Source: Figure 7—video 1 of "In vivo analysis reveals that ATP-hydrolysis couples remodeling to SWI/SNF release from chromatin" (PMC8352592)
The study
The authors use live-cell imaging of Drosophila third-instar larval salivary glands, whose nuclei contain giant polytene chromosomes, to study how the chromatin remodeler ATPase Brahma (BRM, SWI/SNF family) interacts with chromatin and what part ATP plays in this.

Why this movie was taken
It belongs to the experiments on nucleotides in permeabilized glands. An isolated gland expressing GFP-tagged BRM (green) was treated with 0.01% digitonin, which makes cells permeable to large molecules, then washed and imaged by confocal microscopy in buffer. ATP was added; the matching still figure gives a final concentration of 2 mM. Single panel, one channel; the round green objects are nuclei of the gland. No DNA or histone marker is shown. The printed clock runs from 00:00:00 to 00:01:20 (read as h:min:s), with about 9 distinct images, so probably about 10 s apart. The exact moment of ATP addition relative to the clock is not stated. No scale bar in the frames.

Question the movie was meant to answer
Does the GFP-BRM signal in permeabilized gland nuclei change after ATP is added, and if so how and how fast?

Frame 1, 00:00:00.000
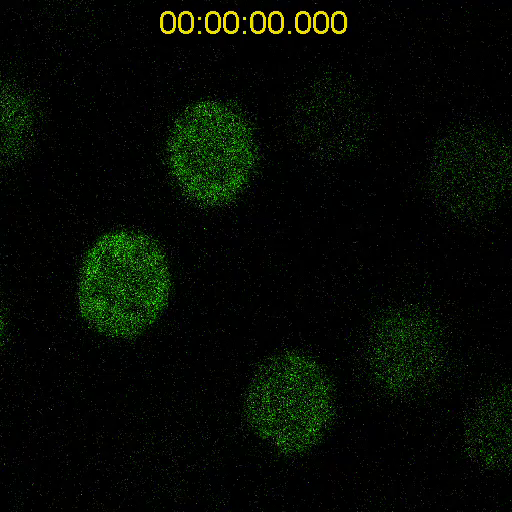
These are secretory cells of the larval salivary gland, whose nuclei hold polytene chromosomes: many DNA copies aligned in thick cables, so chromatin binding can be followed in a living nucleus. BRM is the motor of a large SWI/SNF complex. From other work, it uses ATP hydrolysis to pull DNA around nucleosomes and open regulatory sites, and remodelers of this kind often stay bound only for seconds. Digitonin has made the cells leaky and the wash should have removed much of their soluble ATP, so adding ATP tests whether fuel changes how BRM is held: released, redistributed or bound more tightly.

At clock zero, the nuclei still retain GFP-BRM, while the surrounding cytoplasm is nearly empty. Within the best-focused nuclei, BRM is spread broadly but unevenly, with weak mottling and darker patches that may be gaps between chromosome arms or the nucleolus; crisp bands are not resolved. Fainter nuclei probably lie off the focal plane, so their dimness need not mean less BRM. Retention suggests that much of the BRM is chromatin-bound, probably in an ATP-poor state, but an intact nuclear envelope could also trap such a large complex. Whether ATP has already arrived cannot be told from this frame.

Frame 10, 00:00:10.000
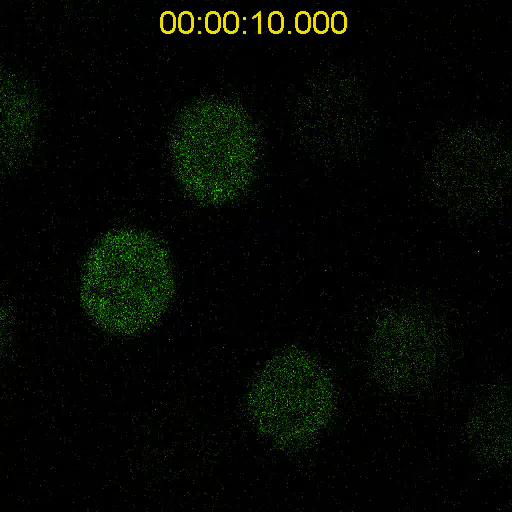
The nuclei are rapidly losing BRM signal: within ten seconds GFP-BRM falls by about a third, and by a similar fraction in the well-focused and the fainter nuclei. If ATP has reached them, BRM may be resuming its catalytic cycle: a remodeler stalled on nucleosomes without fuel could bind ATP, hydrolyse it and let go. Release into the nucleoplasm alone would only spread BRM out; losing a third of the signal also needs freed BRM to leave the nucleus or GFP to stop shining.

The mottling fades in proportion and keeps its contrast in the sharp nuclei, so no large pool of evenly spread BRM is building up inside. The cytoplasm does not brighten, so export is not visible, although BRM leaking into that much larger, permeabilized space could be too dilute to see. The nuclei keep their size and outline, which argues against rupture or collapse. A focus shift would not readily dim nuclei at different depths together. Photobleaching remains possible, and one interval cannot separate it from release.

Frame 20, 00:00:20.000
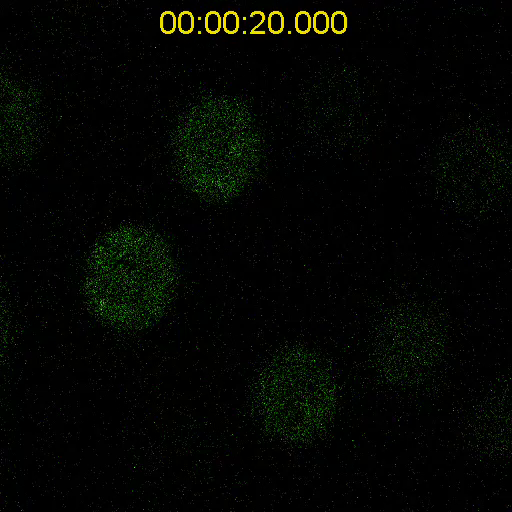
The nuclei continue to lose BRM signal at an unchanged fractional rate: another third goes in this second ten seconds, leaving well-focused and fainter nuclei alike at a little over 40% of where they started, with size and outline nearly constant. There is no lag and no acceleration, so if ATP drives this it was probably already acting at clock zero. The steady, shared decline is what release of many stalled complexes would produce. No set of bright sites outlasts the rest, so a large, stably bound subset is not evident, though the signal is too grainy to exclude one.

A real loss also requires freed BRM to get out. In fish cells, milder digitonin left the nuclear envelope closed to a 70 kDa dextran (PMC6393519), so a very large intact BRM complex would need an envelope made leakier here, or would have to come apart. The cytoplasm gains no signal that would show escape. Bleaching, or GFP dimming if the added ATP acidified the buffer, could also lower every nucleus together; no ATP-free control is shown here.

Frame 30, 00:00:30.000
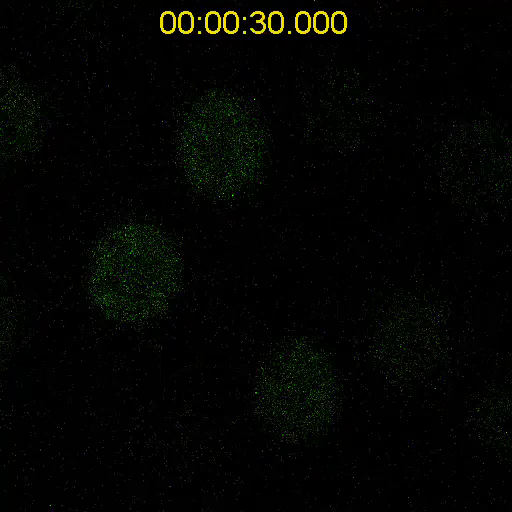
The nuclei go on losing BRM signal: GFP-BRM drops by nearly another third, in both the well-focused and the fainter nuclei, to about 30% of its starting level, with no sign yet of a plateau. The decline runs through each whole nucleus rather than advancing inward from the rim. ATP is small enough to cross a nucleus within seconds, so its spread inside the nucleus is probably not the slow step. The pace would instead be set by BRM letting go of chromatin, or by freed complexes finding a way out through the envelope.

If release were limiting and exit fast, the remaining BRM should still trace the chromosomes; if exit were limiting, it should look more diffuse. In the two brightest nuclei the remnant still carries the uneven pattern seen at clock zero, which leans toward slow release with fast exit. This is not proof, because a nucleolus or other spaces could exclude free BRM too, and bleaching would also preserve the pattern. Nuclear outlines persist, the gland is drifting, and the cytoplasm does not brighten.

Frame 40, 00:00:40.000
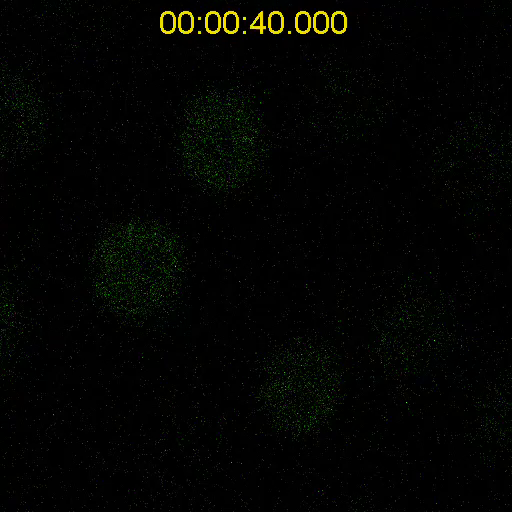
The nuclei are still losing BRM signal, but the loss has begun to slow even as a fraction: about a quarter goes in these ten seconds, against about a third in each earlier interval, leaving a little over a fifth of the start. The faintest nuclei, now hard to see by eye, retain much the same fraction as the clearest. If ATP is driving release, a time constant of roughly 25 seconds is slower than the 4-7 second stable binding measured for yeast remodelers (PMC8352589). Freed BRM probably rebinds many times in such dense polytene chromatin before escaping, or ATP is still building up in the gland, although no wave of dimming crosses it and the fastest loss came first.

ATP also binds magnesium, and magnesium compacts chromatin in digitonin-treated cells (PMC3694102), so BRM might be loosened without using ATP as fuel. The nuclei do not visibly swell, which argues only weakly against this. A trace of the original BRM pattern remains in the two brightest nuclei, but it cannot show how much is bound, and bleaching remains possible.

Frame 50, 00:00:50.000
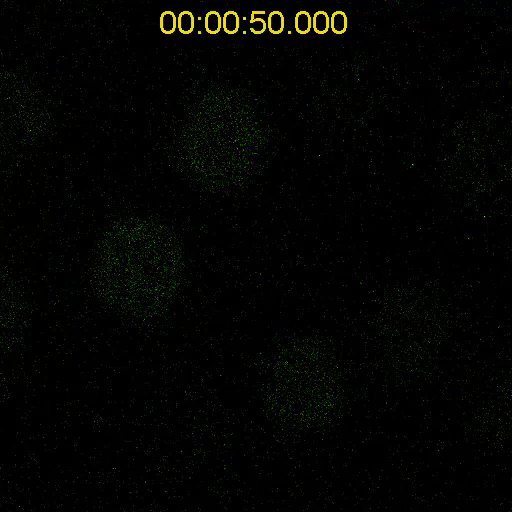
The nuclei lose about another fifth of their remaining BRM signal but have not emptied: GFP-BRM in the three clearer nuclei is down to roughly 17% of its start, yet each still stands out from its cytoplasm. If freed BRM could cross the envelope easily and nothing held it back, nucleus and cytoplasm should approach the same level. The remaining contrast therefore means some BRM is still held, either by rebinding to the polytene chromatin or behind the envelope. The fractional loss has now slowed from a third to a fifth per ten seconds, which would fit a part of the BRM that lets go or escapes more slowly; mixed bleaching rates could look the same.

The nuclei fade together, with none emptying abruptly, which argues against sudden rupture of individual nuclei. Bleaching would give the same pattern, so this does not separate the two. The nuclei do not swell; their visible cross-sections are if anything slightly smaller than at the start, probably because the focal plane has moved off their widest part. With so few photons left, any chromosome pattern cannot be judged reliably, and the faintest nuclei remain detectable only weakly.

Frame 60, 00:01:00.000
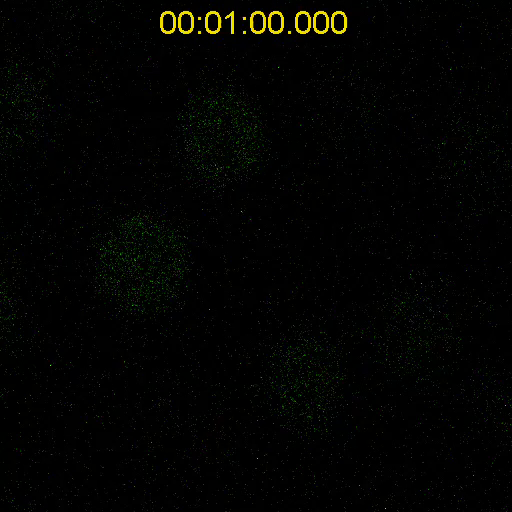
The nuclei are still losing BRM: GFP-BRM falls by roughly another fifth over these ten seconds when the three clearer nuclei are taken together, to about 14% of its start, and all three still stand out from their cytoplasm. The absolute step is small and hard to see by eye. Smaller steps are expected if each bound BRM has a constant chance of letting go, because fewer complexes remain to leave. That does not explain why the fraction lost per interval is also lower than the initial third, which hints at BRM that leaves more slowly, or at a weak remnant that the display reproduces poorly. A separate, tightly held pool would need a lasting plateau above background, and there is none yet.

The fainter nuclei remain just detectable. Their persistence suggests that BRM is depleted to a similar degree across the gland, though bleaching would also do this. The gland keeps drifting, and the nuclei show no swelling or sudden collapse. Whether the remaining BRM is on chromosomes or free cannot be read from so weak a signal.

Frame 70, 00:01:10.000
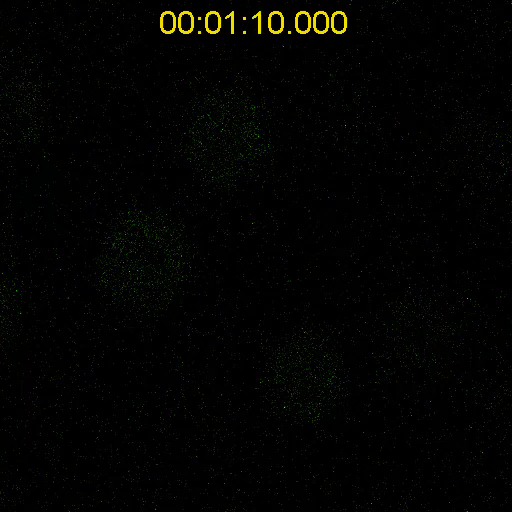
The nuclei are still losing BRM signal after more than a minute: GFP-BRM in the three clearer nuclei drops by nearly 30% together, a larger fraction than in the previous interval, to about a tenth of its starting level. The slowing of the loss is therefore not yet a plateau. The nucleus that was brightest falls most and now looks much like the other two, but it had fallen least in the interval before, so this is probably fluctuation in a weak signal rather than a faster release in that cell. Over the whole minute all three have lost nearly the same fraction, which fits both ATP-driven release with escape and bleaching; a small focus shift could exaggerate this one step.

Continued loss also gives no sign that the gland has used up the added ATP, since stalled remodelers might then rebind and hold the signal steady. A faint nuclear excess of BRM remains over the cytoplasm and nuclear outlines persist, but whether this remnant is chromosome-bound cannot be told.

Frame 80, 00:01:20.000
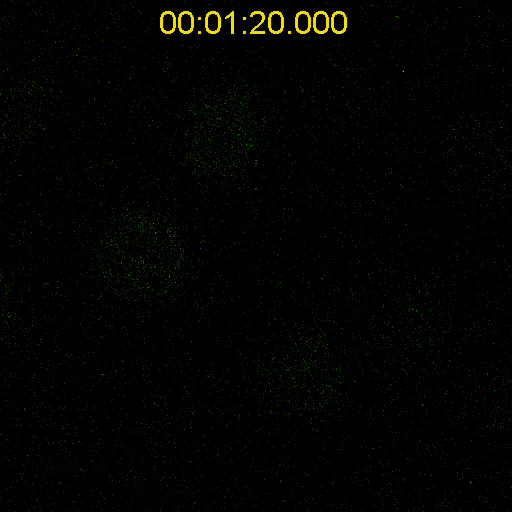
The nuclei lose only a little more BRM over these last ten seconds: taken together the three clearer nuclei drop by about 10-15%, the smallest step of the movie and not certain in any one of the two best-seen nuclei, and the third dims most clearly. All three still stand out from their cytoplasm at about 8% of their starting level. Two such weak frames cannot separate slow continuing loss from a small retained pool.

Across the movie, the nuclei lost about 92% of their BRM signal within 80 seconds, half of it in the first 17 seconds or so, together and without rupture or swelling. This fits ATP letting stalled BRM cycle, release chromatin and escape, which would make ATP a fuel for turnover as well as for remodeling. In yeast, ATPase-dead remodelers of other families stay bound at least about twice as long (PMC8352589). Escape itself was never seen, and bleaching would produce the same immediate, shared decline. An ATP-free gland imaged identically would test bleaching; a poorly hydrolysed ATP analogue would test whether release needs hydrolysis or only nucleotide binding.

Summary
BRM is the ATP-driven motor of a SWI/SNF chromatin remodeler. At 00:00, the permeabilized salivary gland nuclei hold plentiful GFP-BRM, unevenly spread and clearly above the cytoplasm. Much of it is probably bound to polytene chromatin and stalled for lack of ATP, although no chromatin marker confirms this. The nuclei lose about a third of their remaining signal in each of the first three ten-second intervals, with no lag, in sharply focused and fainter nuclei alike. From 00:40 the loss slows, mostly to about a fifth per interval, and by 01:20 about 8% is left in the clearest nuclei. The mottled pattern does not dissolve first: the brightest nuclei keep its relative contrast and layout at least to 00:30 while it fades.

A plausible mechanism is that ATP lets BRM resume its cycle and release nucleosomes, after which freed complexes leave through an envelope made leaky by digitonin. Release alone would redistribute BRM within the nucleus, so a true loss also needs exit. Milder digitonin kept a 70 kDa dextran out of fish-cell nuclei (PMC6393519), so easy exit of a large complex cannot be assumed. The nuclei do not burst or swell, and the cytoplasm never brightens, although escaping BRM could be too dilute to see.

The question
Yes, the signal changes: nuclear GFP-BRM falls throughout the gland, to about 66% at 00:10, 43% at 00:20, 30% at 00:30, 22% at 00:40, 14% at 01:00 and 8% at 01:20. The half-time is about 17 seconds. Comparing 00:00, 00:20 and 00:40 shows this best; 01:00 and 01:20 show the faint remainder.

The movie answers how and how fast the signal changes, but not whether ATP causes it. The decline is already at full speed in the first interval, with no pre-ATP baseline and no ATP-free control, so photobleaching could account for much of it. Focus drift alone would not dim nuclei at different depths equally. It also cannot show whether hydrolysis is needed, or whether the remaining BRM is bound to chromatin.

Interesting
1. Nuclei at different focal depths lose nearly the same fraction at the same time, with no wave across the gland. ATP may reach all cells quickly, leaving BRM release or exit to set the pace. The shared fading is certain; the cause is not, since bleaching would look alike. Test with sparse imaging, a fluorescent ATP analogue and an ATP-free gland.

2. The remaining BRM keeps its original pattern early on, the fractional loss slows after 00:30, and a weak nuclear excess survives at 01:20. Slow release with fast exit, plus some slowly exchanging or rebinding BRM, would do this; so would bleaching with a low-level background. Confidence that the excess exists is high; confidence that it is a distinct pool is low. Test by imaging longer, with a DNA marker and photobleaching recovery of the remnant.

3. The gland drifts steadily by about a third of a nuclear diameter, and the two brightest neighbouring nuclei come about 6% closer together, while the spacing of other neighbours changes less consistently. ATP could be restarting actomyosin contraction in the permeabilized cells, though passive drift or tilt is more likely. Confidence in the approach is moderate, in the cause low. Test by adding ATP with a myosin inhibitor while tracking a membrane marker, with buffer-only addition as control.

